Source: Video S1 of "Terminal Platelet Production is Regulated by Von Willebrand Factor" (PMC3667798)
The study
The authors take washed platelets from mouse or human blood, perfuse them through VWF-coated glass microchannels at high shear, and film their shape and behaviour on the surface. They compare blood with and without VWF. Cells on the surface are classed as discoid platelets or as proplatelets (elongated, dumbbell-shaped or multibodied forms).

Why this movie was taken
It is part of the basic description of the flow assay. According to its caption, the platelets are from Vwf−/− mice, which lack VWF in plasma, vessel wall and platelets; a companion movie shows Vwf+/+ platelets. Shear rate 1800 s−1, one fixed field, 40X, transmitted light, no fluorescent marker. The printed clock runs from 0:15:00 to 0:21:29, about 1.25 s per frame on average; the caption gives 0.25 image/s, so the true interval is unsure. Flow direction is not stated. An arrow and an arrowhead may be drawn on some frames to mark objects being followed. Scale bar 20 µm.

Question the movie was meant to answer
How do platelets from mice lacking VWF behave on a VWF surface under high shear, and do their shapes change over time?

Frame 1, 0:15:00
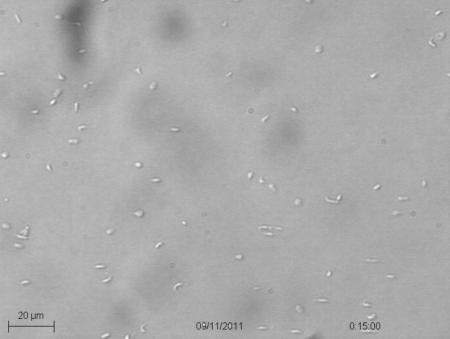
The platelets here face a surface they should be able to grip even though they lack VWF themselves. Under high shear, immobilised VWF exposes its A1 domain to platelet GPIb-IX-V. These bonds form and break quickly, so a platelet can be slowed, tethered or made to roll, and firmer arrest usually also needs activated integrin αIIbβ3. A resting platelet keeps its disc shape through a marginal microtubule coil and a membrane skeleton linked to GPIb, so pulling on that receptor could deform the cell. Vwf−/− platelets keep GPIb but have no VWF in their granules to release, so the experiment tests whether the coated VWF alone supports adhesion and shape change.

At 15 min, scattered, mostly single platelets occupy the surface without large aggregates. Their sharp outlines at 1800 s−1 suggest that most are attached or moving slowly. Shapes are already mixed: compact bodies about 3 µm across, rods of about 5 µm, a pear-shaped cell with a thin tail that is probably a tether, and a few curved or multibodied forms, some possibly touching neighbours. Many rods lie roughly parallel, probably along the flow. Some may be discs seen edge-on, so one frame cannot separate true proplatelets from tilted discs, nor show whether shapes are changing.

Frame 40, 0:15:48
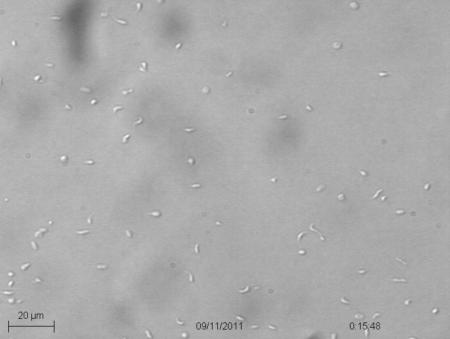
The coated VWF is catching Vwf−/− platelets without locking most of them down: they creep along the surface in one direction, presumably downstream, pausing and moving on independently. One compact platelet near the upstream edge barely moves for about 15 s, then travels roughly 25 µm by 0:15:48; a nearby rod swings from crosswise to along the drift, then stops for about 20 s as a curved form. Most averages lie between near zero and 0.5 µm/s on the printed clock, but one compact platelet covers 26 µm in 28 s (0.9 µm/s). All are far slower than free flow. This fits short-lived GPIb–A1 bonds breaking upstream and re-forming downstream, although bonds are not visible.

The pear-shaped platelet advances about 7 µm with its tail trailing upstream, now longer, supporting a drag-stretched tether. The longest form is a slim shaft with a bead at its upstream end, about 10 µm in all and lying along the drift. At about 0:15:22 it folds crosswise into an S, bead and shaft staying joined. Its length, waist and unity suit a multibodied proplatelet better than touching discs. It was already present at the start, so this is bending, not disc-to-proplatelet conversion. No large aggregate forms.

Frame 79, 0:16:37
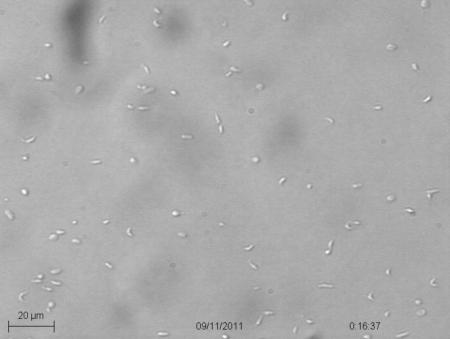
The platelets keep trading bonds with the coated VWF one by one, so how fast each moves probably reflects how many GPIb–A1 contacts it holds at that moment. A compact platelet catches up with a rod lying along the flow, passes it and ends about 30 µm downstream (roughly 0.6 µm/s on the printed clock), while the rod creeps only about 3 µm. The two separate cleanly, so this encounter gives no sign of the stable αIIbβ3 bridging that would build an aggregate.

The pear-shaped platelet shows what an anchor does: with its tail stretched upstream it creeps only about 4 µm in 48 s, then in the last second or so jumps a further 4 µm as the tail disappears. A tether that lost its hold on VWF explains both at once, whether it snapped or let go.

The 10 µm beaded cell bends through an arch, lies straight along the drift by about 0:16:15 with a knob at its downstream end, then curls up its upstream half. A shorter rod holds for about 25 s before moving on, swinging crosswise and curving. Both look like mechanical deformation of elongated cells; lasting conversion of discs to proplatelets is still unproven.

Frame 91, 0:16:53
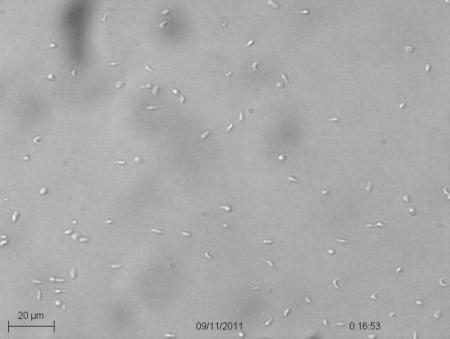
The platelets keep rolling over on the VWF rather than settling, and much of their apparent shape change is reversible. The beaded cell about 10 µm long is the clearest case: it closes into a small ring at about 0:16:38, then reopens along the drift to about 9 µm by 0:16:53, still in one piece. A closed ring would be easy to score as a compact platelet, so outline at one moment does not identify a cell. A shorter rod also bends to a crosswise profile and lies lengthwise again after about 11 µm, and a crescent reverses its curvature and then looks straight over about 12 µm.

The platelet that lost its tail at 0:16:37 now runs about 22 µm in 16 s (1.4 µm/s), some fifteen times its tethered speed. Its short stub points upstream, then downstream, then upstream again, as expected of a tumbling cell. This strongly suggests that the tail had been carrying the load. A small platelet elsewhere hardly moves.

In an upstream cluster, a compact platelet drifts up to a rod and stays against it for about 10 s, together resembling a dumbbell. At least some multibodied forms may therefore be two neighbours in contact. Stable proplatelet conversion is still not shown.

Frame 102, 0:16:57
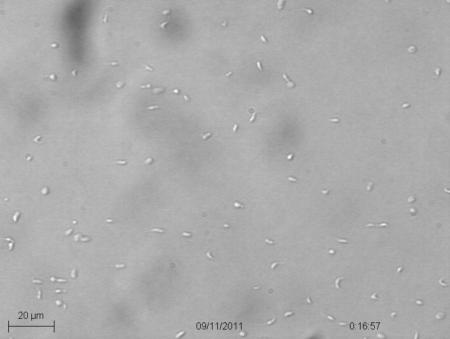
The VWF surface now holds a hinged cell or closely joined pair at the upstream edge, the object the authors mark with an arrowhead. Its compact, curved profile advances about 3 µm and opens into a thin process lying along the drift, with a thicker body swung crosswise at its downstream end. GPIb–A1 bonds on the thin part are probably acting as the anchor while drag pulls the bulkier part. That would suit a flexible proplatelet, but two touching platelets could look the same.

Elsewhere, a compact platelet reaches the downstream end of a tilted rod, making a dumbbell outline from two cells that were distinguishable moments earlier. This strengthens the warning that not every multibodied form is a proplatelet. A crescent straightens crosswise, and a crosswise rod turns lengthwise, both consistent with rolling or pivoting. Grip remains individual: one rounded platelet slips about 5 µm while the rod just upstream stays put.

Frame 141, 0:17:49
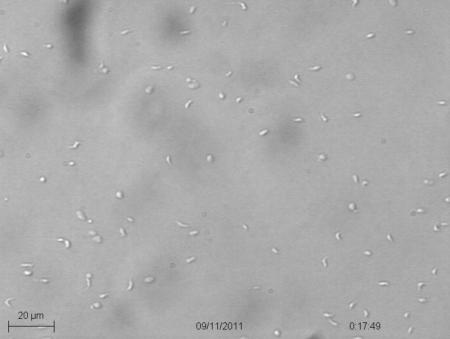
The Vwf−/− platelets keep sliding over the VWF and do not hold on to one another, so several multibodied outlines resolve into neighbours. The dumbbell made by a compact platelet and a tilted rod splits within about 9 s; the compact member travels roughly 26 µm while the rod stays near its place. In the upstream cluster, another compact platelet loses its rod, then by 0:17:49 touches a different, crosswise rod. This partner exchange fits brief contact rather than stable αIIbβ3 bridging.

Two objects behave differently. The hinged one keeps its thin process and bulky body joined over about 24 µm (roughly 0.5 µm/s on the printed clock). The process mostly trails upstream, so it probably works as a slipping anchor, its GPIb–A1 bonds being replaced as it is dragged. The 10 µm beaded cell hooks its downstream end, then by about 0:17:26 is drawn out lengthwise with a knob at each end and a thin bridge between, before its upstream end curls. It too moves as one. This persistence through repeated folding favours proplatelet-like cells, although a firmly bound pair remains possible for the hinged one.

Nearby, a rod creeps only about 3 µm while a rounded platelet covers 32 µm, so grip still varies from cell to cell.

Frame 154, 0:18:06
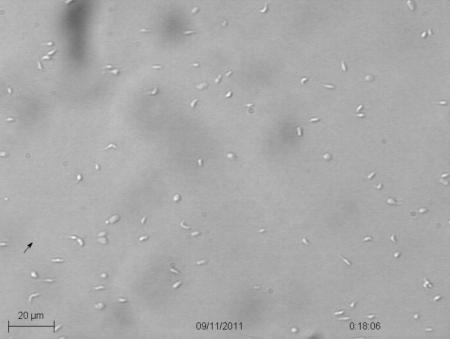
The coated VWF gives the platelets a stop-and-go hold. A compact platelet stays put for the first few seconds, runs most of its 16 µm between 0:17:54 and 0:18:03, then almost halts. Probably too few GPIb–A1 bonds held during the run, until new ones caught. A rod beside a near-stationary platelet starts lengthwise, swings and bends, and lies lengthwise again about 14 µm on, another reversible turnover under drag.

The hinged object advances only about 6 µm with process and body still joined, strengthening the one-cell reading. The authors' arrow at 0:18:06 points not at it but toward a very faint, tiny body about 17 µm behind, on the line its process has followed. That body creeps about 4 µm. It could be a scrap shed from the process or a small particle held independently; its origin cannot be seen.

Contacts keep rearranging: the compact platelet that touched a crosswise rod at 0:17:49 is visibly apart within seconds, while near the downstream edge a rod drifts into a compact cell and curls against it. A broad pale platelet overtakes a small body and then touches it upstream, making a knobbed outline from two cells seen apart. Four elongated cells crowd near the upstream edge but stay distinguishable, so there is still no clear aggregate.

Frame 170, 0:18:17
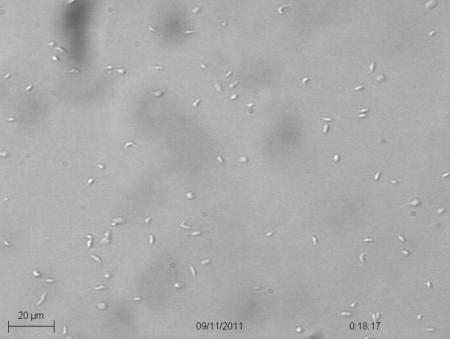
The platelets are being turned over around points held to the VWF, and thin processes seem to serve as the anchors. Near the downstream edge, one platelet starts with its process pointing downstream. Its body then advances about 10 µm past a process tip that stays nearly in place, leaving the process stretched upstream. GPIb–A1 bonds are probably concentrated at that tip, though the bonds themselves are not visible.

The hinged object advances only about 6 µm and its process folds over the crosswise body while staying joined, as expected of a flexible cell. The tiny faint body behind it creeps about 5 µm. A rod beside it tumbles through nearly half a turn, covering about 12 µm in the first 4 s before slowing, and a hooked cell upstream straightens.

The broad platelet and its small partner remain together for the whole 11 s, but they were separate before they met, so contact or a weak bond explains this as well as a shared body. Near the downstream edge the rod and compact cell that had come together uncurl lengthwise and the rod then leaves; this is two neighbours parting, not fission. Lasting proplatelet conversion is still not shown.

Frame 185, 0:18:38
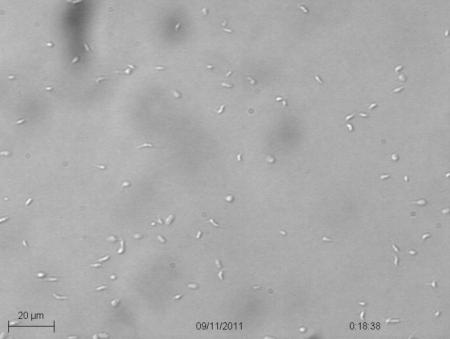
The coated VWF still holds each platelet on its own, and contacts between platelets give way. The broad platelet leaves its small partner within about 4 s, runs roughly 12 µm and meets another compact cell, with which it briefly makes one curved outline before the two are distinguishable again.

Grip also fails and recovers stepwise: one compact platelet covers about 17 µm in two short runs separated by a near-stop, then stalls, as expected if few GPIb–A1 bonds hold it at once.

An arched cell takes the whole interval to open into a nearly straight form about 7 µm long with tapered ends, advancing about 7 µm. Drag is probably straightening a flexible cell, though slow rolling could contribute. The hinged cell swings up against two pale neighbours, for a few seconds making one chain with them, then comes free and unfolds into a J over about 14 µm. Followed frame by frame it is the same cell, and its two lobes never part. The tiny faint body behind it has also broken into motion, covering about 15 µm along the same line. Existing elongated cells are reshaped, but no clear disc-to-proplatelet conversion appears.

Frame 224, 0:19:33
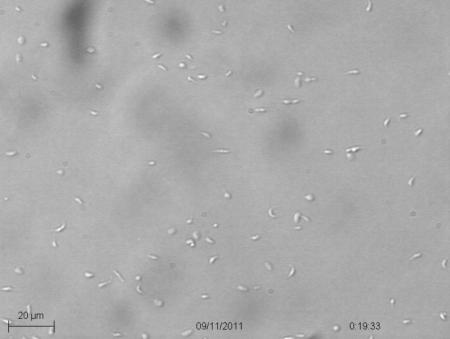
The longest cells are repeatedly bent and straightened as they travel, which suggests flexible bodies turning around shifting GPIb-A1 anchors. The arched cell that had opened by 0:18:38 swings crosswise within 8 s, curls into a tight crescent by 0:19:15, then lies straight along the drift at 0:19:33, again about 7 µm long and some 33 µm farther on. Its earlier straightening was therefore temporary. A neighbouring crescent goes through the opposite order, straightening lengthwise and then curving again, although rolling of a bent cell could account for part of this.

Grip still changes stepwise: a rounded platelet barely moves at first, covers about 13 µm in the 9 s before 0:19:15, then nearly stalls. A broad platelet draws level with the neighbouring crescent, passes it and separates, again without stable bridging.

The hinged cell can be followed through the crowd. A rod touches it to make a Y and leaves, pale platelets brush against it and fall behind, and it goes from J to two-lobed bar to a tight C while covering about 31 µm (0.6 µm/s). Partners come and go but its own lobes stay together, which supports a single flexible cell. Existing elongated cells refold; no disc clearly becomes a proplatelet.

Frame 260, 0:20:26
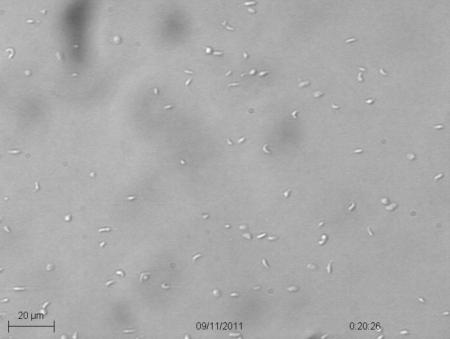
Individual platelets are being folded around their holds on the coated VWF. The roughly 7 µm cell that lay straight at 0:19:33 slips only about 2 µm in 18 s, then curls crosswise, opens lengthwise as it runs about 8 µm, and by 0:20:17 becomes a crescent that nearly stops. A rod downstream of it swings crosswise, drifts about 13 µm, then creeps only about 2 µm from 0:20:00 as it curves. Both crescents bulge upstream with their tips swept downstream, as expected if GPIb–A1 bonds hold mid-body while drag pulls the ends.

An obstacle can do the same job. A slender cell swings crosswise, meets a nearly stationary compact platelet and at about 0:19:39 wraps around its upstream side. It stays curled there to 0:20:26 with the compact cell in its hollow, so its bend need not mean a mid-body bond.

The hinged cell is the fastest mover: it balls up, reopens as a two-lobed form and travels about 58 µm (1.1 µm/s) without dividing, brushing past a rod on the way. It is short and folded for much of this run, so probably few contacts hold it. A dumbbell elsewhere separates into two platelets that finish about 15 µm apart; these had met as separate cells earlier. No disc clearly becomes a proplatelet.

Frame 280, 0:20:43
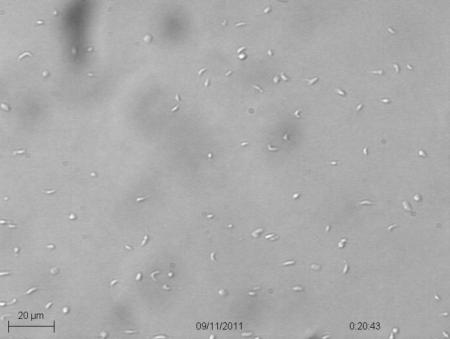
Flexible elongated cells keep opening and folding around their holds on VWF. One compact, tilted cell opens into an arch by 0:20:30 as it slips about 5 µm, then stays extended and nearly still to 0:20:43, about 6 µm long. A few GPIb–A1 bonds probably hold it while drag spreads its ends. It had been long and curved before, so this is unfolding or turning, not disc conversion. A hooked cell near the upstream edge likewise widens into an open arch.

The two-lobed object now marked by the arrowhead is the hinged cell first marked at 0:16:54. It turns from an S-shape to a lengthwise dumbbell and back crosswise over about 8 µm without separating, as it has through the whole journey, which strongly favours a physical link. The arrow again points close to a barely visible small body on the same line, probably the earlier one, now far behind.

The compact platelet cupped in the wrapped crescent slides out downstream by about 0:20:37. The crescent neither follows nor opens, so it has a hold, or a set curve, of its own. A compact cell and rod probably travel over 10 µm together, and four crowded cells close into two groups; longer-lived contacts therefore do occur, still without a large aggregate.

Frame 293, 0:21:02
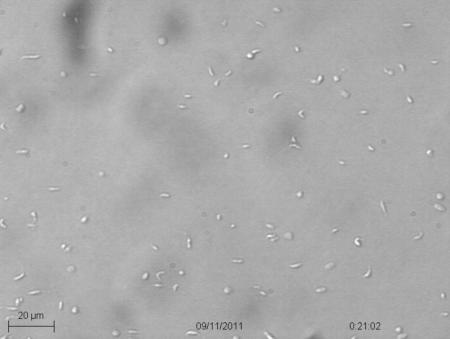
Platelets folded around their holds on VWF stay bent while those holds last and change orientation when they slip. The 6 µm arch creeps only about 4 µm by 0:20:59, flattening lengthwise, then swings crosswise as it runs nearly 4 µm by 0:21:02. Probably the GPIb–A1 bonds restraining it failed and new ones caught one end. Two other crescents, bulging upstream, move only about 2 µm and stay bent, which fits mid-body anchoring better than free rolling.

Reshaping remains reversible: the arch near the upstream edge straightens lengthwise to about 8 µm, while the marked two-lobed cell folds into a compact C over about 6 µm without separating.

Multibodied outlines are still ambiguous. A crescent reverses its curve, catches a slower small cell and with it forms a Y. A pale platelet touches a rounded one and tumbles clear; the rounded cell stays nearly still until about 0:20:56, then runs about 10 µm. No disc clearly becomes a proplatelet.

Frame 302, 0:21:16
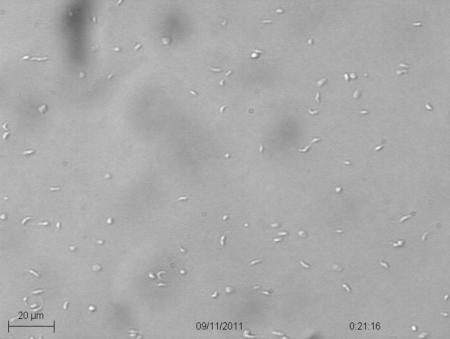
Platelets can stay bent even after turning on their VWF holds, which qualifies my mid-body anchoring idea. A crescent that bulged upstream slips about 4 µm while turning a quarter turn by 0:21:08, then nearly stalls for 8 s as an open U with its arms now spread along the drift. Drag alone should not keep that fold, so two GPIb–A1 contact sites may pin it, or its cytoskeleton may hold the curve. Another crescent barely moves and keeps its C shape although nothing now fills its hollow.

The Y separates into its two cells by 0:21:05; the small one then swings past and meets the crescent end to end, making one long S outline. A knobbed form likewise sheds a compact cell that joins another, showing how neighbours mimic proplatelets. By contrast, the marked two-lobed cell unfolds from its C to a lengthwise dumbbell and travels about 18 µm without separating, supporting a real link. A rod stays fixed throughout. No disc clearly becomes a proplatelet.

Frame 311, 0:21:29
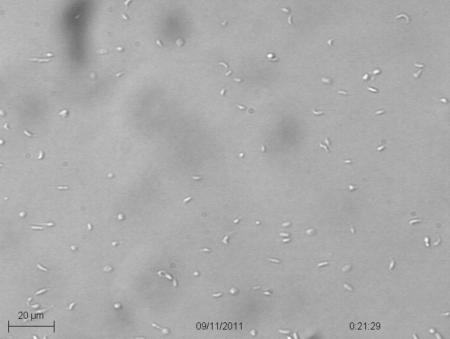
The coated VWF still holds platelets by renewable contacts while drag turns and folds them. A straight cell about 8 µm long, lengthwise at 0:21:20, is a C bulging upstream by 0:21:23, stays almost still for 2 s, then slips about 5 µm and swings into an arch along the drift. This fits temporary mid-body GPIb–A1 anchoring. The open U keeps its curve while moving only about 2 µm, again suggesting two holds or a cytoskeletally set bend.

The marked two-lobed cell catches a small curved one and for about 8 s the two make one long serpentine outline, the best imitation of a multibodied proplatelet in this interval. By 0:21:29 they are apart and the marked cell is still two-lobed. The S splits by 0:21:20 when its downstream member swings crosswise; the other turns and comes alongside by 0:21:26. A nearly stationary crescent and its neighbours now form a beaded chain. A broad pale platelet narrows to a bright rod over about 7 µm, probably a disc turning edge-on, so rods should not automatically be counted as proplatelets.

To the end, adhesion without plasma or platelet VWF remains mobile and mostly individual, with reversible reshaping, no large aggregate and no proven disc-to-proplatelet conversion.

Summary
Vwf−/− platelets lack their own VWF but are expected to keep GPIb, so coated VWF can catch them. Each cell probably grips through short-lived GPIb–A1 bonds; other work describes platelets translocating on VWF by sequential, intermittent A1–GPIbα bonds (PMC5021522). This fits the stop-and-go creep seen throughout: tracked cells average about 0.3 µm/s, most between 0.1 and 0.6, with sustained runs above 1 µm/s. Distinguishable outlines in the field rise from about 54 to 70. Compact, rod-like, tailed and curved cells are already present at 0:15:00.

A tailed platelet creeps at 0.1 µm/s, loses its tail at 0:16:37 and then runs at 1.4 µm/s, so the tail had been an anchor. A beaded cell about 10 µm long folds to an S (0:15:22), straightens (0:16:15), closes to a ring (0:16:38) and reopens. The hinged cell under the arrowhead stays whole from 0:16:54 to 0:21:29 while travelling about 180 µm, repeatedly folding and unfolding. Contacts usually separate, and no large aggregate forms, although small groups and a beaded chain appear.

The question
The movie answers partly. It shows clearly that Vwf−/− platelets adhere to VWF at high shear yet stay mobile, mostly single and repeatedly reshaped. Elongated outlines make up about half of those seen throughout. The 10 µm beaded cell is too long to be a 3 µm disc seen edge-on, and the hinged cell keeps its lobes through many turns and many passing partners (0:16:54–0:21:29); both support proplatelet-like cells.

Shapes do change over seconds, but reversibly, and no disc is convincingly followed into a proplatelet. Edge-on discs (0:21:29) and touching neighbours (0:17:49, 0:21:16) mimic these forms, and a ring can hide one. Recording starts at 15 min, so onset is not seen. In the companion Vwf+/+ movie, measured the same way, only about one outline in five is elongated and fewer cells lie in the field. That agrees with more elongated forms without VWF, but one movie of each, counted by outline, cannot establish an effect of genotype.

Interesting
1. Thin processes anchor moving bodies: the run after tail loss (0:16:37–0:16:53) and a process tip that stays while the body passes it (0:18:17). They could be membrane tethers or microtubule-containing proplatelet shafts. I am fairly sure of the anchoring, but not of the structure. Live membrane and tubulin labels, with GPIb blockade during flow, would test this.

2. Some cells keep a bend while nearly still. One wraps around a compact platelet at 0:19:39 and stays curved after that platelet has left (0:20:37–0:21:16); another holds a U (0:21:08–0:21:29). Two adhesion sites or a coiled microtubule bundle could hold it. The persistence is clear, the cause a guess. Stopping flow, imaging contact sites by interference reflection, and disrupting microtubules would separate these.

3. Fission is the known last step by which proplatelet fragments become discs (PMC7614665), but it is not shown here. Two dumbbells that came apart (0:18:17 and after 0:19:33) had been assembled earlier from separate cells. The one open hint is the barely visible body near the authors' arrow (0:18:06, 0:20:42), on the track of the hinged cell: a shed scrap or an unrelated particle. Confidence is low. A membrane dye at higher magnification, and mixing two differently dyed platelet populations so that two-colour forms must be pairs, would tell.

